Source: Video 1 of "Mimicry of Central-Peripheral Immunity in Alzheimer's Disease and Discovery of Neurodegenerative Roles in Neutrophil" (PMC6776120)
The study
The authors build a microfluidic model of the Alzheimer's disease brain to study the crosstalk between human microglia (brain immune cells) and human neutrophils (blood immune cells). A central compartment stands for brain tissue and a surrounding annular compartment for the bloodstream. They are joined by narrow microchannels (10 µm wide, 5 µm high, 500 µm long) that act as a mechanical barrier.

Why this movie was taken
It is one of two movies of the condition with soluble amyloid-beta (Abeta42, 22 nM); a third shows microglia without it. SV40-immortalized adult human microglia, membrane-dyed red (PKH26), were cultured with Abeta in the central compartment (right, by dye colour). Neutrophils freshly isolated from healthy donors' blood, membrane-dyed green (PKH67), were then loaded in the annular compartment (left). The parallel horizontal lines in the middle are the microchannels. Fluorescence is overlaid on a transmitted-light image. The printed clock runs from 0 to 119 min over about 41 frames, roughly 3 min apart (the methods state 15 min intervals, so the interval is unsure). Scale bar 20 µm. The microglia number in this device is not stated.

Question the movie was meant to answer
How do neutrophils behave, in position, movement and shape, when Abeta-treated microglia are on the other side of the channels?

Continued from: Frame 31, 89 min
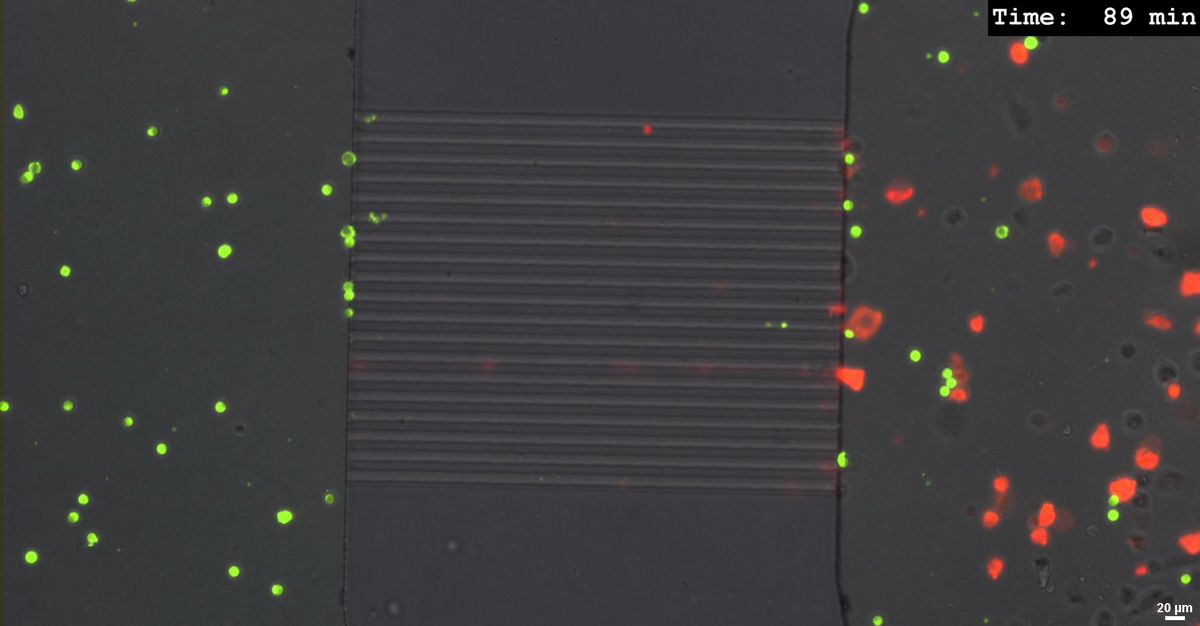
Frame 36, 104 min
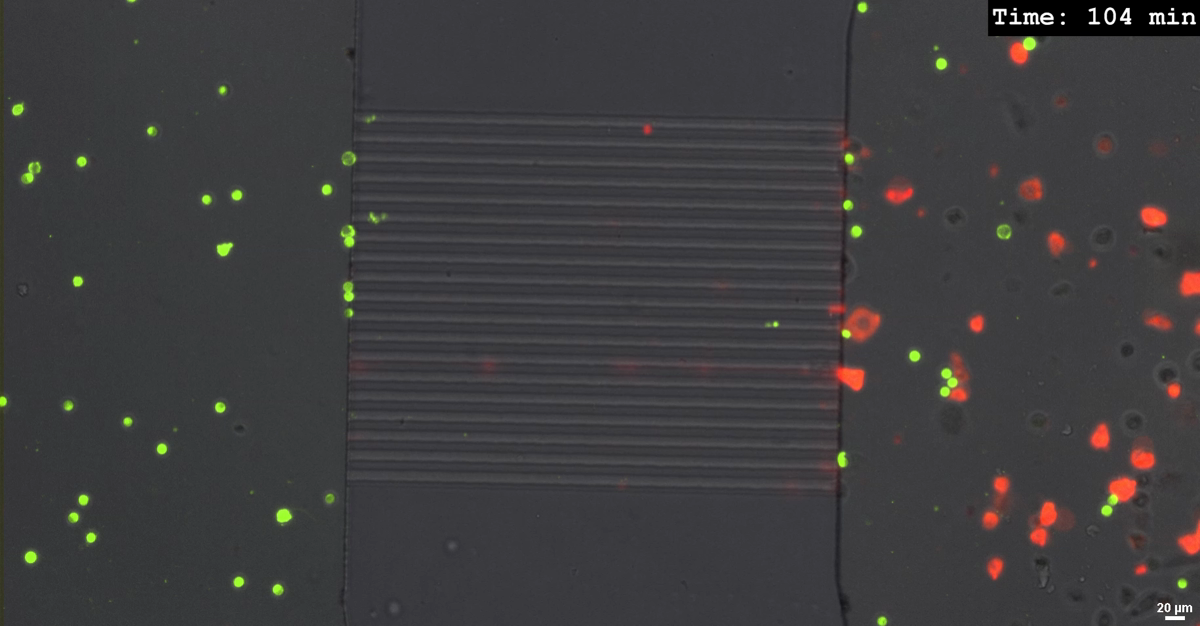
With the flow largely spent, the neutrophils settle into a nearly static state, and none visibly enters or crosses the barrier in 15 min. Those waiting at the mouths stay put, and the two torn-looking bodies just inside keep the same shape. On the blood side the few cells that still move cover only about 5-15 µm in total, roughly 1 µm/min or less, far below crawling speed. If the microglia were releasing a strong attractant, polarized cells should be advancing now. Instead most neutrophils are round, though one blood-side cell becomes more lobed. Weak signalling, desensitization or poor cell health could explain this.

Attachment persists. The trio beside the lightly labelled microglial material barely moves. Beside the large microglial cell, the inner neutrophil holds its place while the outer one, separated from it by a narrow gap at 89 min, swings about 8 µm around it and closes that gap. A loose tether between the two neutrophils, residual drift or weak crawling could swing it; firm adhesion is not shown.

In the channel, the front PKH67-labelled fragment retracts another 10 µm toward its stationary partner, slowing as it nears. This fits tether recoil better than backflow.

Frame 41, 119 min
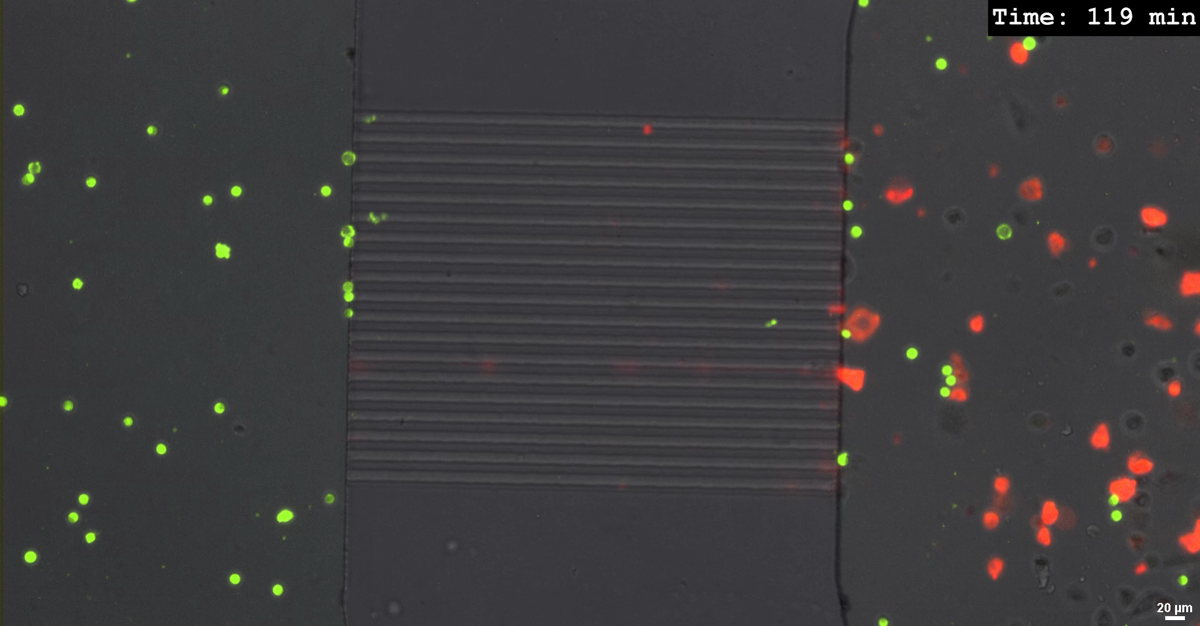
The system ends nearly at rest. No neutrophil visibly enters or crosses the barrier, and those at the mouths stay put, as do the two torn-looking bodies inside. One blood-side neutrophil keeps moving at only about 1.5 µm/min and not directly toward the channels, which suggests weak drift rather than homing.

Beside the large microglial cell, the outer neutrophil swings about 15 µm around the stationary inner one by 116 min, then partly back by 119 min, ending with a small gap between them. A flexible tether or nearby drift fits this to-and-fro motion. The trio stays by the microglial material, so the contacts that last are few and stationary.

A neighbouring microglial cell creeps about 6 µm as its faint, rounded bulge shrinks. This cell was pushed about 17 µm in the 65 min surge, and it is now back within about 2-3 µm of its earlier place. It probably kept an anchor and pulled itself back, by contraction or elastic recoil; a neutrophil signal is not needed. The channel fragments meet, consistent with tether recoil.

Overall, neutrophils reached the microglia, largely aided by flow; directed attraction remains unproven here.

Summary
Neutrophils can sense attractants and crawl by pushing out an actin-rich front, but this device can also carry them by fluid movement. The movie shows a mixture of both. Between 0 and 12 min, many neutrophils are irregular or stretched. Those in channels mostly creep, though one covers about 40 µm in 6 min, while some blood-side cells drift along the barrier. Between 23 and 53 min, neutrophils cross, several jumping hundreds of micrometres between frames, and the crowded channel empties. Between 62 and 65 min an apparent flow surge clears the channels and pushes or removes some microglia, and a second wave of neutrophils then reaches the barrier. Visible brain-side neutrophils rise from about two at 0 min, plus one at an exit, to roughly ten at 53 min and sixteen at 74 min, some perhaps from outside the field. Drift fades by 89 min. By 119 min most neutrophils are round and nearly still, a few beside microglia. Most microglia have stayed in place, and one displaced cell has returned.

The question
The movie answers this partly. Position is clear: neutrophils accumulate on the microglial side (0, 53 and 74 min), and a few stay beside microglia (53 to 119 min). Shape changes too, from irregular and often elongated (0 and 12 min) to mostly round (53 min onward). Movement is mixed: steady advances suit crawling, but the jumps, moving fragments and displaced microglia point to flow. If frames were really 15 min apart, 400 µm would be about 27 µm/min, the mean reported in channels toward LTB4 (PMC5789854), although the fragments would still need flow. In the second Abeta movie, too, channels empty and brain-side neutrophils jump between 62 and 65 min, so much of the accumulation in both comes with one event. In the Abeta-free movie no neutrophil crosses in 66 min, which agrees with recruitment by activated microglia. That movie has only five frames, shows no surge and looks different in cell density and layout, so it is not a flow-matched control. Attraction by microglia still needs one, and a measured gradient.

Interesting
First, neutrophils round up and slow on both sides of the barrier. This could mean a fading gradient, receptor desensitization, light damage or declining health. The change is clear, its cause unknown. Adding fresh CXCL8 late, with a viability dye and reduced illumination, would separate these.

Second, one neutrophil stays against a large microglial cell from 53 to 119 min, three stay by lightly labelled microglial material from 74 min, and the remains of a cluster stay against another microglial cell from 65 min, while others pass by. This could be selective adhesion or simple trapping. I am moderately sure contact persists, but not that signals pass. Integrin blockade, controlled flow and calcium reporters could test this.

Third, neutrophils seem to lose membrane in the channels. A faint PKH67-labelled thread trails one cell from 26 min, labelled pieces line a channel at 74 min and slide both ways, and two torn-looking bodies stay wedged just inside the mouths from 68 min. Squeezing plus flow probably stretches or tears cells, though the source of the pieces is unseen. Faster imaging with membrane and DNA dyes could distinguish membrane fragments from extracellular traps.

